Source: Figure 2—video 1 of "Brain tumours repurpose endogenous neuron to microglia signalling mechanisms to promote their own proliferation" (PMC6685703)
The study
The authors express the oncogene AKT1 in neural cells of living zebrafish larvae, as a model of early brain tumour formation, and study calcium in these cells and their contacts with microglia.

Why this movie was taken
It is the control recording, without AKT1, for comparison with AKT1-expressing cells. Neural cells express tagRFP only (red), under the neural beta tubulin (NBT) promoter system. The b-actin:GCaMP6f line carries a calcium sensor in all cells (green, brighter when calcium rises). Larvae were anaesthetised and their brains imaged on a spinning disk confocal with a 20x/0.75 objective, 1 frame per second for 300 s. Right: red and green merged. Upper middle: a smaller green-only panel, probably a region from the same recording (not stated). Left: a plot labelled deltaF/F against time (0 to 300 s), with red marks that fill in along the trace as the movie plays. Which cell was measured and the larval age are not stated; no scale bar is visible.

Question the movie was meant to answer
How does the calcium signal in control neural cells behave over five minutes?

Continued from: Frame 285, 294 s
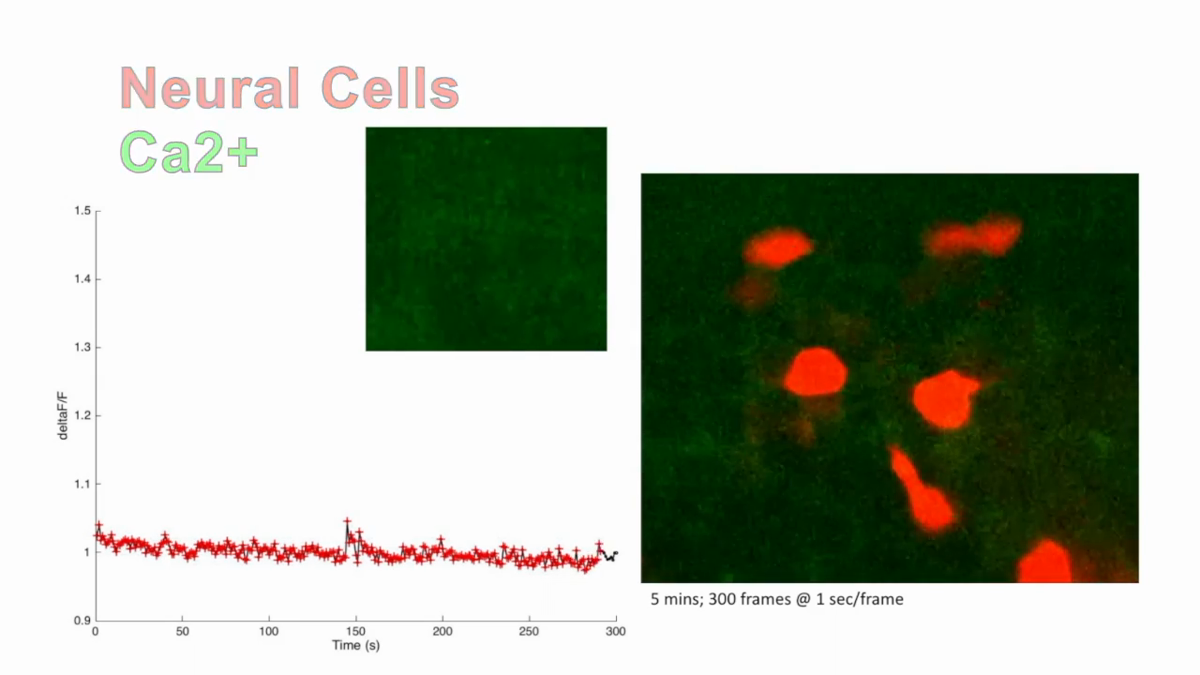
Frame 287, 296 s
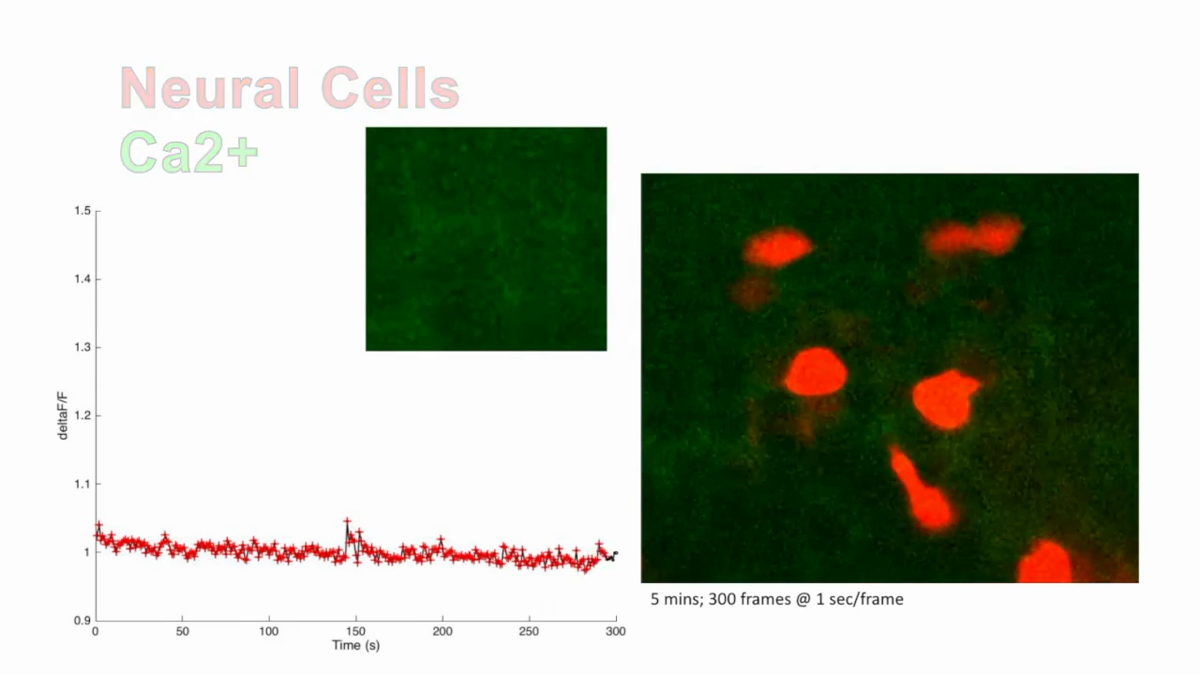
The measured control cells are back at calcium rest after the small bump at 290–291 s. The marks now cover its fall, from about 1.01 to between 0.99 and 1.00 by roughly 294 s. A fall over a few seconds would suit calcium being pumped out or back into the endoplasmic reticulum, but jitter of this size has drifted back just as fast elsewhere in the trace, so the shape does not make a real calcium entry more likely.

GCaMP6f mottling becomes slightly stronger in the sensor-only panel. It is spread across many places and no brighter than earlier flicker, so it does not point to one cell responding or to a wave. The merged view still repeats early images and cannot report on the somata now. The low-activity baseline I described at 294 s stands.

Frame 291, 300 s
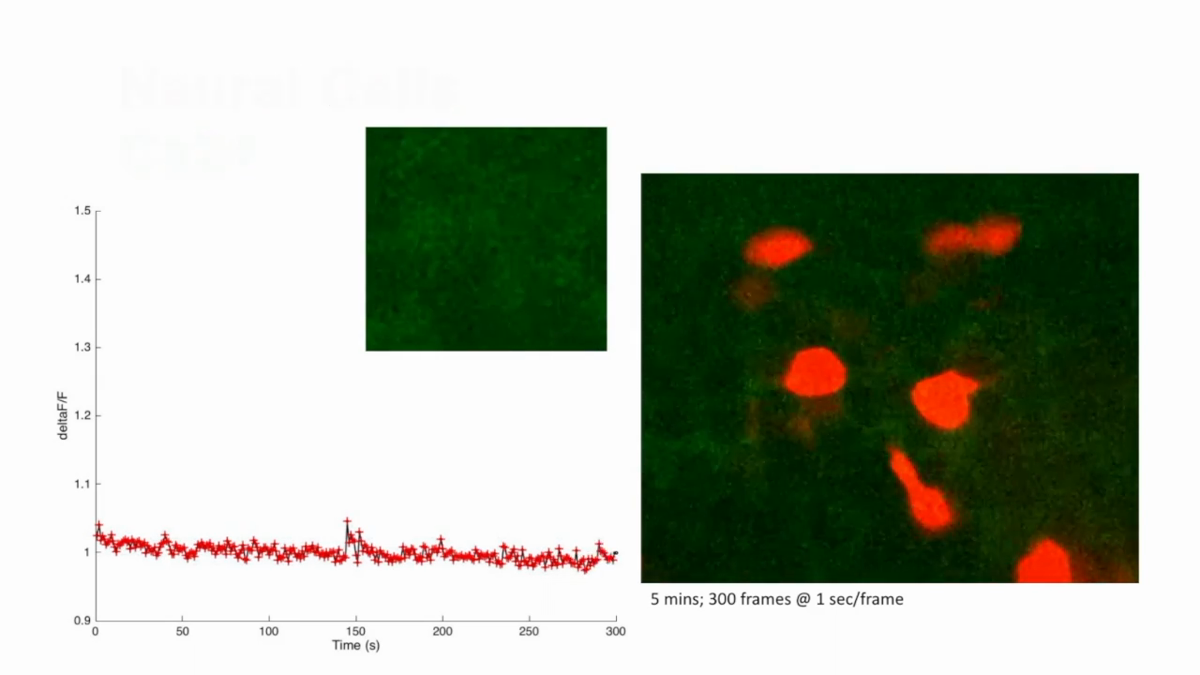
The measured control cells end the five minutes at calcium rest. The marks reach nearly the end of the trace, at about 0.99–1.00, and the last samples show no jump and slow decay of the kind a burst of firing or store release would give. Fine GCaMP6f mottling in the sensor-only panel changes at 299 s, with no clear cell brightening alone around the round soma, and is the same at 300 s. That last panel image is held, so its constancy adds no evidence of quiet.

The tagRFP-positive somata in the merged view are replayed from the first minute or so, and their shapes say nothing about health at 300 s. The trace ends a few percent below its start, probably from bleaching, and the peaks near 145–152 s remain its only candidate response. One possible event in one recording shows that calcium activity was low here, but cannot give a reliable rate for control cells.

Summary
Neurons hold cytosolic calcium low by pumping it out of the cell and into the endoplasmic reticulum. Firing, receptor activation or store release raises it briefly, and calcium-bound GCaMP6f brightens. In this control brain, the measured signal stayed close to rest for five minutes. The trace slipped from about 1.02–1.03 to 1.00 during the first minute or so, then to about 0.99 by the end, probably from bleaching. Small bumps near 40, 199 and 290 s did not clearly exceed the jitter. Peaks of about 1.045 near 145 s and 1.03 near 152 s were the only candidate rise in the trace, back to baseline within about 15 s. No tagRFP-positive soma brightened with them. The tissue was not wholly silent: small unlabelled spots beside the round soma brightened for a few seconds at about 58–86, 165–168 and 253–257 s, and GCaMP6f rose broadly for one image near 190 s. No wave crossed the tissue. The labelled somata kept their positions and shapes while they could be followed, to about 227 s. From 228 s the merged view returns to its opening picture and repeats early images, so only the trace and the sensor-only panel, an enlargement around the round soma, report the last 70 s. The one-step brightness changes at 14, 20 and 228 s come from playback or display.

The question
Calcium in the measured control cells stays near baseline for five minutes, within about 5%, with at most one brief, small episode at 145–152 s. The movie answers this partly. The trace shows no sustained or regularly repeated rise, whereas the companion AKT1 recording swings repeatedly, by about 4–10% for 20–30 s at a time, with a visibly flashing cell. The control peak is thus not tiny on that scale, but it is shorter and did not recur regularly. The trace cannot rule out sparse single spikes, because of one-second sampling, about 1% jitter and possible dilution by surrounding sensor. The measured region is not identified, and nowhere in the images follows the trace beyond chance. Strong tagRFP could hide modest rises. Anaesthesia may matter: tricaine, a usual choice for larvae, quickly lowers forebrain activity but largely spares the tectum [PMC11458748]; drug and region are not stated here. One recording without AKT1 cannot itself show an effect of the oncogene.

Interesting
First, the peaks at 145 and 152 s could be two short bursts of calcium entry or store release. The steady tagRFP outlines make a twitch less likely, but the source is unseen and confidence is low to moderate. Faster volumetric imaging with the measured region marked would help; blocking sodium channels would test for firing.

Second, small spots beside the round soma brighten repeatedly, one of them near 58, 70, 85 and 255 s, and a curved streak appears beside the elongated soma at about 157–158 s. Unlabelled neurites, glial or microglial processes could be having brief calcium rises; noise or passing material could imitate them. Confidence is moderate that the 70 and 165 s episodes are in the recording, since both views show them, and low for their cause. A glial or microglial marker with GCaMP6f could identify them.

Third, the broad rise near 190 s, seen in both views without a change in tagRFP, could be a brief volley in many fine processes or a momentary change in sensor excitation. Confidence is low from one sample. Imaging without anaesthetic and at higher speed, with a calcium-insensitive reference excited by the same laser, would separate these.

